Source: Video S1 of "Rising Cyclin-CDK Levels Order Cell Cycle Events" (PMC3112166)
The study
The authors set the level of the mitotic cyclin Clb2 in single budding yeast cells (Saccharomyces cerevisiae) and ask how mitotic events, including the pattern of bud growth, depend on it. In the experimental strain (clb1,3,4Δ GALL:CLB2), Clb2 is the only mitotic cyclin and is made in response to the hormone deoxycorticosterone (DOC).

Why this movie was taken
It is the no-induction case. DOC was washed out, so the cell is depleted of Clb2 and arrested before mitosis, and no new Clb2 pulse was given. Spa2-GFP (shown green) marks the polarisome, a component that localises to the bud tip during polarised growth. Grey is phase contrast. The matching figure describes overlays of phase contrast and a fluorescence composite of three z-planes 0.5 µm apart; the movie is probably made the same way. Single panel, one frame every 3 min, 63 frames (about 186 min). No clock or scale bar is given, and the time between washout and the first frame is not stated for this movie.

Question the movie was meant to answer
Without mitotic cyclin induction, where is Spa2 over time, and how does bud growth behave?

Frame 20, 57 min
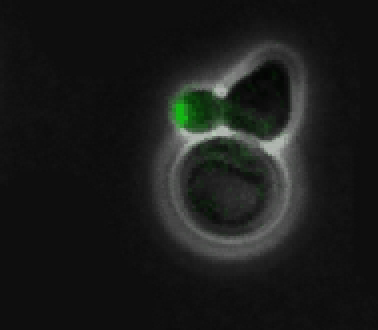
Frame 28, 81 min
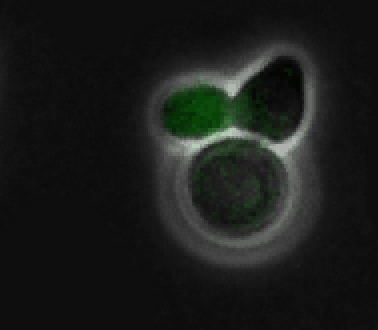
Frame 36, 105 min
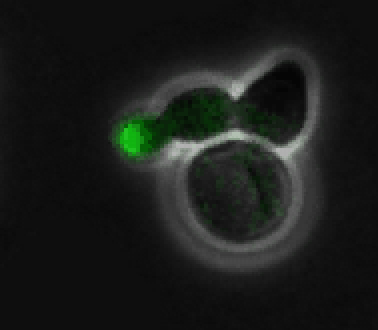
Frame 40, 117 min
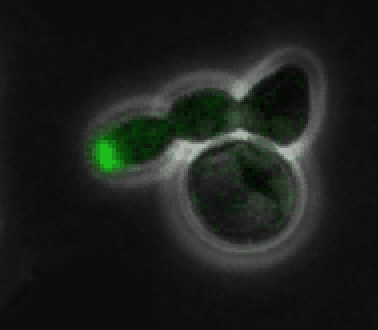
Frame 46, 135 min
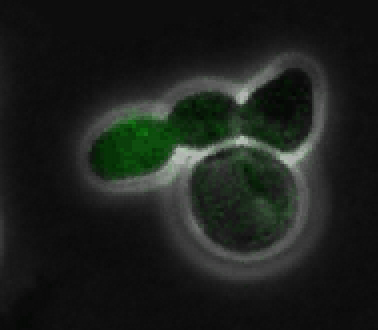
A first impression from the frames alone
The mother's organelles rearrange late in each budding episode, in step with a polarisome several compartments away. Seen: the mother interior is one smooth round body until about 51 min. A phase-dark streak or wedge then appears at 57-69 min (clearest 63), is absent or weak at 78-99, returns at 105-126 (strongest about 117), weakens through about 135-162, and returns at 174-186 (strong at 180). The three appearances fall late in the three long cap episodes, close to cap collapse. Inference: the wedge may be dense cytoplasm or nucleus squeezed between vacuole lobes, so vacuole shape, nuclear position or cargo transport could follow the same rhythm as polarity. Vacuole inheritance is known to be linked to Cdk activity and actin transport. The earlier notes treat the mother as inert. Focus drift or mother rotation as the chain extends could produce some of this, and there are only three events in one cell.

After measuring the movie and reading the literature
Mother cell interior reshapes with each budding burst
In the one arrested yeast cell filmed, a dark wedge opened inside the round mother late in 3 of 3 bursts of bud growth and was seen to fade after the first 2, probably because the mother's large vacuole changed shape, though changing focus explains part of it and the cause is untested.

This is one cell with three events. It has no vacuole or nuclear marker, and no other movie can repeat it, so the organelle's identity and the cause are untested.

A budding yeast cell deprived of its mitotic cyclin makes bud upon bud in bursts, a rhythm the source paper reports. The first reader noticed that the apparently idle mother also changes inside. That observation holds in 3 of 3 bursts; closing was seen after the 2 that could be followed.

In the grey image alone, the mother contains one round pale body, probably the vacuole (inference), until about 54 min. A dark crescent flattens it at 57-66 min and is gone by about 72 min. A slit opens at 105 min, becomes a wedge between pale lobes at about 117 min and slowly closes. A third wedge is large by 171-186 min. Wedge depth peaks at 63, 117 and 183 min. The polarity cap rises near 45, 90 and 147 min and collapses at 63, 120 and 183 min; growth is fastest near 66, 111 and 171 min. The wedge follows cap formation by 12-18 min and growth rate by 3-6 min, and in the second episode outlasts the cap. Growth is as plausible a partner as polarity.

Focus is the serious rival. Of 20 wedge frames among frames 12-62, 19 have a narrow mother halo (<31.6 px); only 1 of 22 wide-halo frames has a wedge. Focus measures plus time explain about 40% of wedge variation, and the first bud's edge is blurrier when the wedge is present. Yet among the 29 narrow-halo frames, the 19 with a wedge and 10 without have equal halo width, while growth is more than twice as fast with a wedge. Frame-to-frame focus changes do not move the wedge (rho -0.11), and it survives in the defocused last frame. Focus modulates visibility but probably does not create the rhythm. A shift of one whole cycle fits growth nearly as well (0.59 v 0.63), so chance is not excluded.

Published Fig. 2A shows the same cell with the slit at 108', 123', 138' and 168' and not at 78', 93' or 153', without comment.

The nearest opened paper finds that vacuoles enter buds 10-20 min after bud emergence and that organelle inheritance mostly continues in S-phase block. What is left as new is the repeated change in the mother with each rebudding, in one cell. Restarted vacuole transport and volume supply to the bud are both guesses.

Verdict: a real three-event association, probably vacuolar, partly shaped by focus. Vph1-marked z-stacks of many unpulsed cells, with and without vac17, would settle it.

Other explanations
1. Focus or tilt changing with chain growth (about 0.3 as main cause; certainly a contributor). For: halo and first-bud numbers above; focus measures plus time explain R2 0.40. Against: frame-to-frame halo changes do not move the wedge (rho -0.11, p 0.45); frames 18, 32, 33 and 35 are in the same halo range without a wedge; from 102 to 105 min the wedge appears while the halo widens (29.1 to 31.3); it stays in frame 44 (halo 32.5) and in the clearly defocused last frame 63 (halo 38.0, depth 0.71; left out of the matched test).
2. Mother rotation as the chain pushes (about 0.1). For: event 1 has a different position and angle. Against: events 2 and 3 recur at the same place, and cell attachments do not visibly turn.
3. Nuclear movement or shape change making the dark body (about 0.2, overlaps the main reading). The green excess is higher in the wedge than in the pale area, consistent with dense cytoplasm or nucleus, but the overlay mode is unknown. No nuclear marker.
4. Green overlay or display artefact: rejected. The streak is in the grey value itself (9-12 v 30-37) and in published Fig. 2A.
5. Independent vacuole fission/fusion coinciding by chance (about 0.1): three events cannot exclude it.

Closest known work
Nearest, opened: PMC8627559 (passages read), Li et al. 2021. Vacuole inheritance begins 10-20 min after bud emergence, and organelle inheritance mostly continues when S phase is blocked with hydroxyurea. Same: vacuole behaviour tied to bud growth rather than cell-cycle progress, similar lag. Different: one budding, measured as entry into the bud; no rebudding, no mitotic-cyclin depletion, no recurrent mother-vacuole shape change in the passages read. Left as new: the repeated change in the mother at each rebudding under mitotic-cyclin depletion, in one cell.
PMC10298490 (passages read): review of nucleus and vacuole shape in mitotic arrest; makes nucleus/vacuole packing plausible; no rhythm in the passages read.
PMC3112166 (source, passages read): growth oscillation only.
PMC10887072, PMC11586526, PMC4586482 (not opened, abstract openings only): Vac17/Myo2 transport control and a vacuole requirement for cell-cycle start.
PMC6763471 (not opened, abstract only): osmolyte/turgor growth model, relevant to the volume idea.
Searches in checks showed no report of repeated mother-vacuole reshaping in Clb-depleted cells; the search covers titles and abstracts of open papers only.

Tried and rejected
Circle fits to the inner rim locked onto the wrong ring in some frames (a first fit failed outright), so outer-halo fits were used. The idea that the mother shrinks during each burst was dropped: the outer halo radius dips (about 80 to 76 and 87 to 84 px) but the inner edge does not, so this is halo width or focus. Green excess in the wedge was not used as proof of cytoplasm. Mother wedges could not be scored in the other movies. First-bud halo width did not track the wedge (rho 0.19) but first-bud edge sharpness did (rho -0.44), so focus stays a partial confound. Circular-shift testing has little power with three cycles. The paper's text and Fig. 2 were opened in the same step as the corrected measurement, so the growth-rate and focus-matched tests came after I had seen Fig. 2B.

